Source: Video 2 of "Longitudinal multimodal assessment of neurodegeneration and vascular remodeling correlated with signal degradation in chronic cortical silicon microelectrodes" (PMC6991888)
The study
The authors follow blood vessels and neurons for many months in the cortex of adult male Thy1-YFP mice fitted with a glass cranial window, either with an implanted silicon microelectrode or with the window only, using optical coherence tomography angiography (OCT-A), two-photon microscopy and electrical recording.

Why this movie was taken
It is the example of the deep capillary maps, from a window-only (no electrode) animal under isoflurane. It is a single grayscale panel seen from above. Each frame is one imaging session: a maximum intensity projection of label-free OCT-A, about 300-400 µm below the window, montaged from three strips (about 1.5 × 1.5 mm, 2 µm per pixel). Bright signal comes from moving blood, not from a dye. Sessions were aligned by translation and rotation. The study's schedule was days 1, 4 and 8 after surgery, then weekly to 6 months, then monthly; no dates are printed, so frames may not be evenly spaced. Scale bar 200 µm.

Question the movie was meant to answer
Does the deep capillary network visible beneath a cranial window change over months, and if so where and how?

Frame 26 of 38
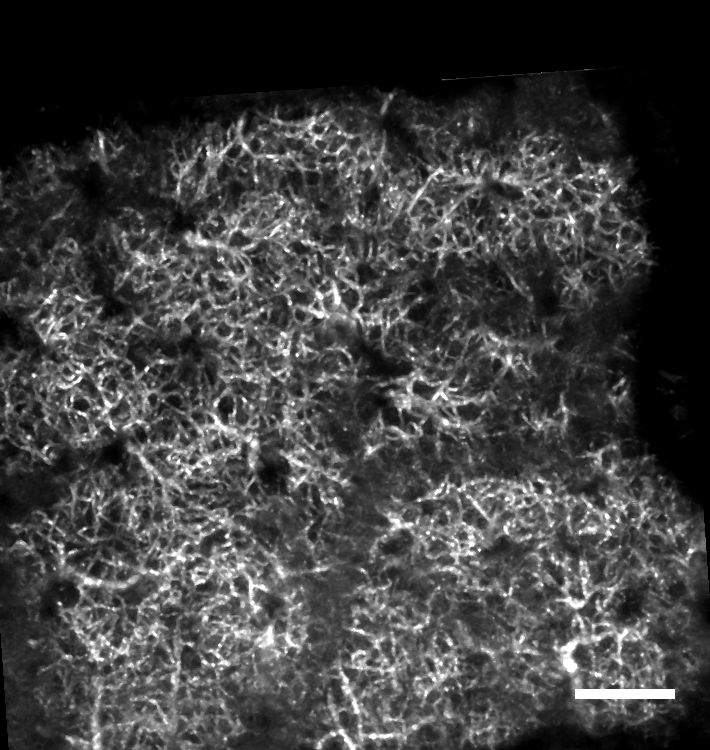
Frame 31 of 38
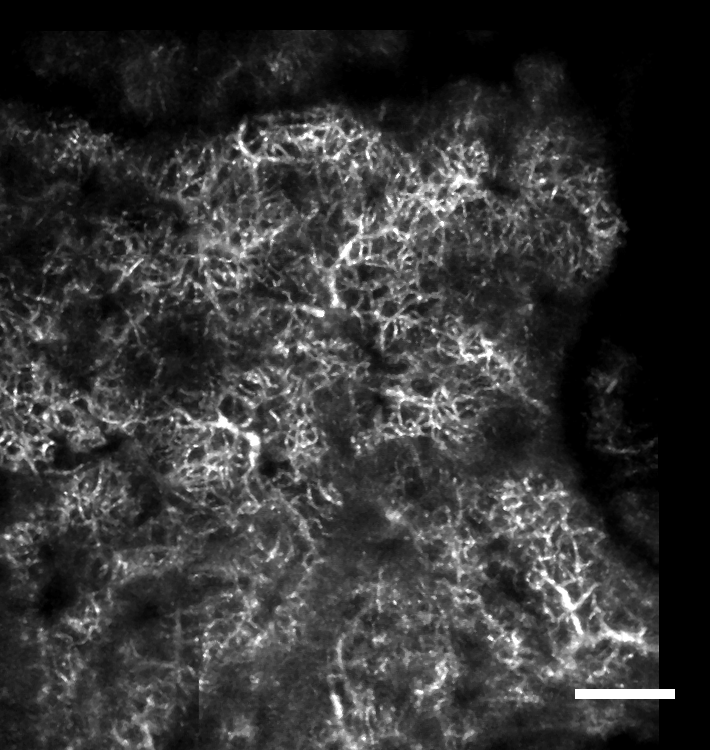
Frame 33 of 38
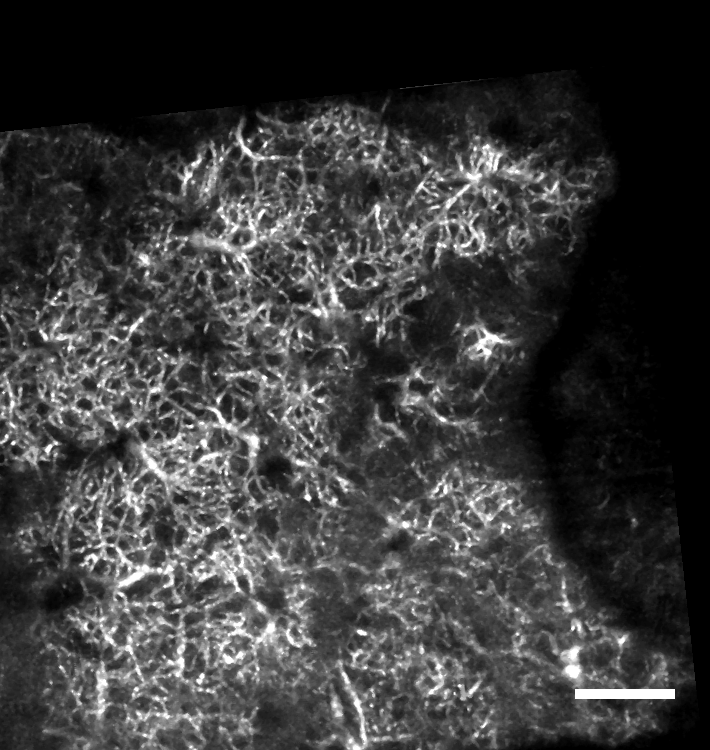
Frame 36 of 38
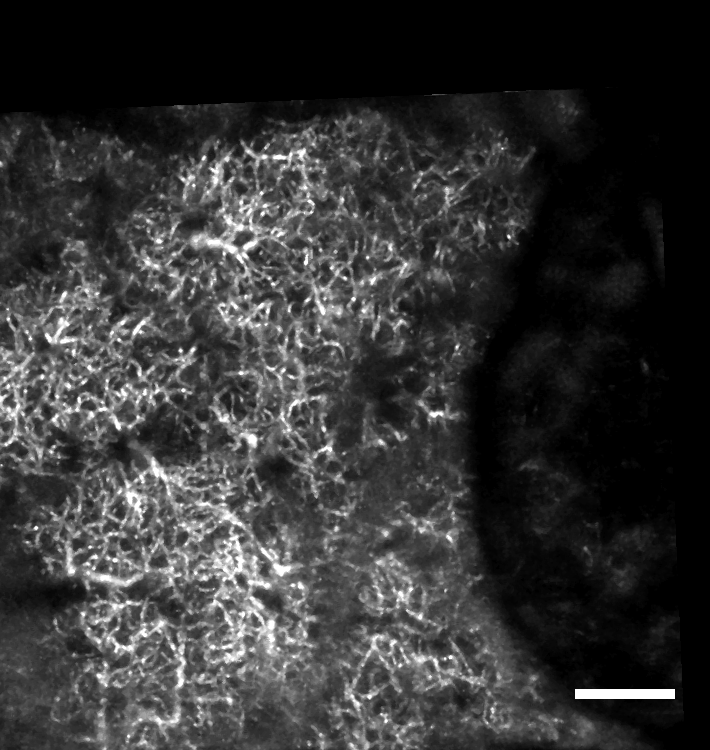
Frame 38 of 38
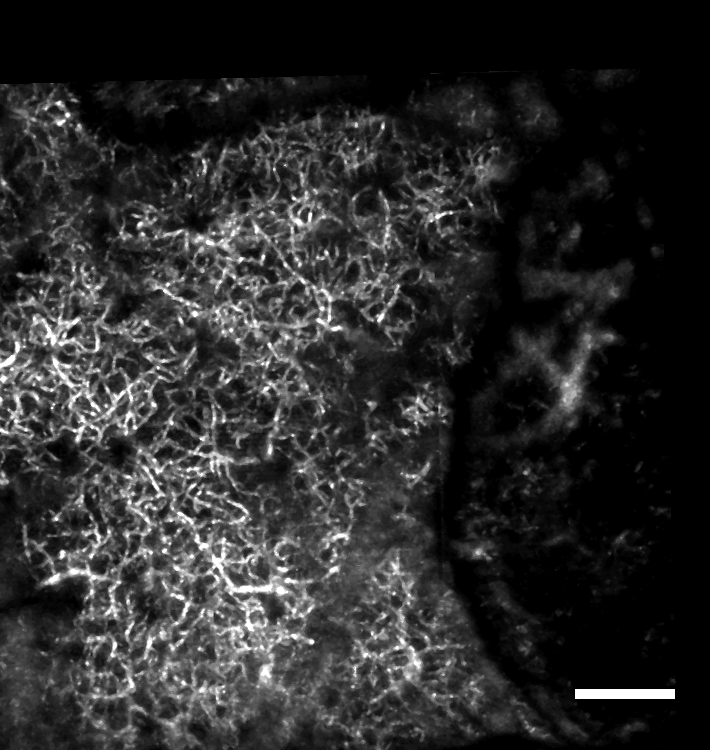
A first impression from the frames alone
Two kinds of flow signal beyond the border: fine fragments and, at the end, broad blurred branches. Seen: faint thin segments show beyond the border in frames 28-32 and mostly fade in 33-35. In frame 38 small curled fragments coexist there with broad, blurred branches. Inference: the fine fragments may be cortical capillaries still perfused under the sheet, and the broad branches may be vessels of the regrown bone or dura. If so, the edge loss is largely optical and the regrowth is vascularised. The notes treat this signal mostly as one thing; separating the two kinds bears directly on shadowing versus capillary loss.

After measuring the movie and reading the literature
Faint blood-flow signals beneath tissue regrowing under a window
Where new tissue grew in under one mouse's brain window, the deep blood-flow map kept faint thin streaks and later a broad branched patch, but the tests could not show whether these are brain vessels or vessels of the new tissue.

The test that would decide this finding, the depth of each signal, cannot be run on a projection movie. A second test, matching the fine fragments to the earlier capillaries, is informative only for frames 30-33.

In this one window-only mouse a dark front advances from the right edge of the deep capillary map. Beyond it the first reader saw thin fragments and, at the end, broad blurred branches. Both are there. Thin segments appear in frames 26-32, dissolve into stripes and grain in 33-35 and are present in 36-38. The broad structure has a median width of 49 um, against 20-26 um for the fragments and 16-18 um for open-cortex capillaries. The broad pattern is not confined to frame 38: 3 of 3 pairs among frames 36-38 correlate above shifted nulls, and it then brightens about six-fold over frame 37. The fine fragments also recur in 3 of 3 pairs among 36-38. Earlier recurrence is mixed: 32 matches 31 and 33, but 31 does not match 30.

The same animal's surface movie registers onto the deep map. As the front advances, pial tree and mesh disappear from the top 200 um and sparse vessels appear in the sheet. The regrowth is therefore visibly vascularised, near the surface.

Are the fine fragments the old cortical capillaries? In frames 30-33, 0 of 4 match an averaged earlier map at p<0.05. Clear cortex in frame 31 passes, and dimmed, noised cortex would still match. Against this, 3 of 32 single-pair comparisons are nominal hits, all from frame 30 and at similar shifts. Frames 36-38 show no match either, but clear cortex in frame 38 fails the same control, so that says nothing. If the sheet pushes the brain down, the slab would sample other vessels and no match is expected.

The broad branches are unresolved. By eye they lie over former pial vessels; template matching is at chance, though without a positive control. Links to sheet vessels are weak and uncorrected. New bone or dural vessels, displaced pial vessels and scattered light all remain open.

The paper reports regrowth in all animals, excludes it from measurement and says it blocks light. The figures I viewed, S3 and Fig. 8, do not show this signal; Fig. 9 was not viewed. Dim patches beyond dark borders are visible in 2 of 3 other deep movies, broad branches in 0 of 3.

Seen: two widths of signal. Untested: their depth, tissue and cause. 'Capillaries still perfused under the sheet' and 'largely optical loss' do not follow from this movie.

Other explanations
FINE SIGNAL. R1 cortical capillaries still perfused under the sheet (first reader), about 30%. For: capillary-like width and texture; frame-30 hits. Against: 4 of 4 frames 30-33 fail the averaged map. Frames 36-38 also show no match (0 of 10 pairs in a check, one at p=0.056), but that is uninformative because the control fails. Other or mixed, including scatter: about 20%. 
BROAD SIGNAL. R2 original pial vessels displaced into the slab, about 20%. For: by eye the left arm overlies a diagonal pial vessel of surface frames 10-32. Against: template matching at chance (deep-38 V vs surface 24: r=-0.26 at registration, local best p=0.53); smallest p for deep 38 was 0.076. This test had no positive control, so its failure is weak evidence. 
R3 vessels or marrow spaces of new bone/dura, about 40%. For: late, stable over 36-38, wider than capillaries. Against: does not trace the sheet vessels of SD001; best links are surface 37 (r=0.26 at registration, best 0.28, null max 0.23, 9 nulls) and surface 34 vs deep-37 V (p=0.011), each uncorrected over about 20 frames. 
R4 projection tails, scattering or uneven transmission, about 30%. For: blurred edges. Against: selective brightening in 38. 
R5 noise or display scaling: not for 36-38; not excluded for 33-35, which are striped.

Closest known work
Nearest paper opened: PMC6991888, the source (only paper opened). Same: same animal, same vascular sheet in Video 1, regrowth named as the cause of lost visibility. Left as new: that residual flow-like signal of two widths persists beyond the border in the deep map, described for one animal, with tissue of origin unknown. 
Abstract openings only: PMC9189679 (cortical and calvarial vessels followed through cleared intact skull; not regrowth under glass); PMC4245213 (OCT microangiography through thinned skull vs open skull; not new bone); PMC13336979 (long-term loss of optical quality in transcranial windows); PMC5343427 (repeated imaging of calvarial marrow). Six queries showed no direct match; that is not proof of absence.

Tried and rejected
1) Broad branches as the old pial tree: persuasive by eye, at chance by template matching (about 1,000 null positions, no positive control, output cut before the end). 2) Broad branches as SD001 sheet vessels: weak uncorrected links only. 3) Fine fragments as earlier capillaries: 3 of 32 single-pair hits, all frame 30, not reproduced with an averaged map. 4) The same test for frames 36-38: discarded as evidence because clear cortex of frame 38 also fails it. 5) Automatic registration gave a wrong solution for frame 32; the solution shared by 20, 36 and 38 was used. 6) First capillary test returned nothing. 7) Masks of frames 26 and 28 were too small (425 and 1,530 px; p=0.36 and 0.22).

